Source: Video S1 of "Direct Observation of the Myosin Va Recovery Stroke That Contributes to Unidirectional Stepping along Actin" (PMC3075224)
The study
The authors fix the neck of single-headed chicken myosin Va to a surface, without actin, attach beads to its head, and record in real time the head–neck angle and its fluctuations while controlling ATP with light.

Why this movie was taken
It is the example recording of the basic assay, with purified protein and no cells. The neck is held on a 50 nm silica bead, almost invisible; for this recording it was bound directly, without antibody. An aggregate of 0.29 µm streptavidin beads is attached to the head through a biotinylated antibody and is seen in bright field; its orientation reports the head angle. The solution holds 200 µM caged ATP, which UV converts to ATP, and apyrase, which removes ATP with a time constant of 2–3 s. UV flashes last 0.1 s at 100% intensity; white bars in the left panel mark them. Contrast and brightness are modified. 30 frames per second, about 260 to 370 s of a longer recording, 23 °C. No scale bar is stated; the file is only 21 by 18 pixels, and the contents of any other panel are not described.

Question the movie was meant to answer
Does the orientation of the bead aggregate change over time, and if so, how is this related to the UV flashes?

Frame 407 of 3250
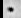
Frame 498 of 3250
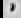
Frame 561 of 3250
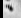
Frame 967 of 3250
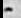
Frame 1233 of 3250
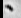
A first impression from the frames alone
The head switches rapidly and reversibly between two long-lived head–neck orientations without actin. Seen: the aggregate leans to one side (frames 1, 929, 1114), stands upright to slightly past vertical (465, 1240, 1422, 1578), then leans again (3109, 3249). The end near the tether hardly moves. The notes put the two means about 75–80° apart in projection, with scatter of about 12–17° inside each longer stay, and most swings within 0.2 s. Known: nucleotide moves the converter between post-stroke and primed positions. Inference: two energy minima, leaning probably post-stroke and upright probably primed, so actin is not needed for the large rotation or its reversal.

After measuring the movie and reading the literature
Myosin head flips between two positions without actin
Beads fixed to a myosin Va head, with no actin present, swing about 78 degrees between two lasting positions and back, which is exactly what the source paper reports and plots for this same recording.

Myosin is thought to re-cock its head off actin: ATP binding swings the head relative to its neck, and the head relaxes after phosphate leaves. The first reader saw this movie as a head switching between two long-lived orientations without actin. That is correct, and it is the source paper's headline result.

What cannot be tested comes first. There is one aggregate, one movie and no control movie. Only 1 of 3 UV bars falls on a frame I can see, so the movie alone does not establish ATP as the cause, and the nucleotide state is never seen directly.

I tracked the aggregate in 542 frames, 0.2 s apart. Its long axis prefers 155.5° and 77.5°; two states fit better than one or three. There are eight changes of state: three upward swings, three returns, and one 0.8 s lean with recovery. Shuffling destroys the persistence. Six of ten analysis settings give the same eight changes and four give more. One end moves about 1.5 pixels, the other 6-7, consistent with a pivot near one end. Interlace, illumination and focus do not explain it.

Some measurements complicate the picture. The upright image is more elongated, so the motion may be partly out of plane. The upright angle drifts: the last stay is at 92° while the others are at 72-79°. Two of the three upright periods last only about four seconds.

The assignment of leaning to post-stroke and upright to primed agrees with the paper. The visible flash, frame 385, precedes a swing by about one second, and Figure 1C shows flashes before three of three upright periods. Across molecules the paper reports a swing after 29 of 29 full flashes, none after 37 flashes to primed heads, a rate that rises with ATP, and a 40 s dwell matching phosphate release. The long switches are thus ATP-driven, not spontaneous hopping.

The legend says this video is about 260-370 s of Figure 1C, and my stays match that trace to within a few seconds, including the higher last level. The brief lean is the reversal enlarged in Figure S6A. The histogram the reader asked for is Figure S8A, and 15 molecules give 85 ± 19°. A synopsis repeats the finding, and muscle myosin shows a recovery stroke without actin by electron microscopy.

The finding is real, well interpreted and already published from this recording. Nothing remains as new.

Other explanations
1. Image artefact (interlace, focus, drift, passing beads): about 1%. For: interlace combs and passing beads are visible. Against: both fields give the same two peaks and background is equal.
2. Aggregate moving between surface contacts: about 3%. For: direct neck binding here, only about 0.1% of duplexes swing, changing axial ratio and upright angle. Against: flash coupling, ATP-dependent rate, and fewer bound beads without myosin or biotinylated antibody. That control tests bead binding, not swinging.
3. Spontaneous hopping for the long stays: about 1%. Against: flashes before 3 of 3 upright periods in Fig 1C. The 0.8 s lean (1 event) is uncoupled from UV and is reported as such.
4. UV light itself moving the bead: under 1%. Against: 0 of 37 flashes in the primed state caused a swing.

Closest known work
PMC3075224 (source, opened): the same recording, two states and reversibility without actin, with more molecules and kinetics. Nothing is left as new.
PMC3084195 (PLoS Biology synopsis, opened): same result in lay terms.
PMC5983685 (Sugi et al. 2018 review, opened at passages): ATP-induced recovery stroke and return in muscle myosin heads without actin, by electron microscopy; different myosin, about 6 nm displacement and no angle trace.
PMC4391024 (myosin 5 interferometric scattering, opened at passages): cites the source; dimer walking on actin, not the off-actin head angle.

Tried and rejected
Three-state angle model: rejected by BIC, although the last upright stay is shifted. Duplicate frames: none (a check's difference values wrapped in 8 bits and are discarded). Interlace and focus: rejected. Finding every UV bar: failed, 1 of 3 recovered. Threshold dependence: checked; 4 of 10 settings add or split crossings. Two literature searches returned no other real-time off-actin head-angle record of single myosin Va.

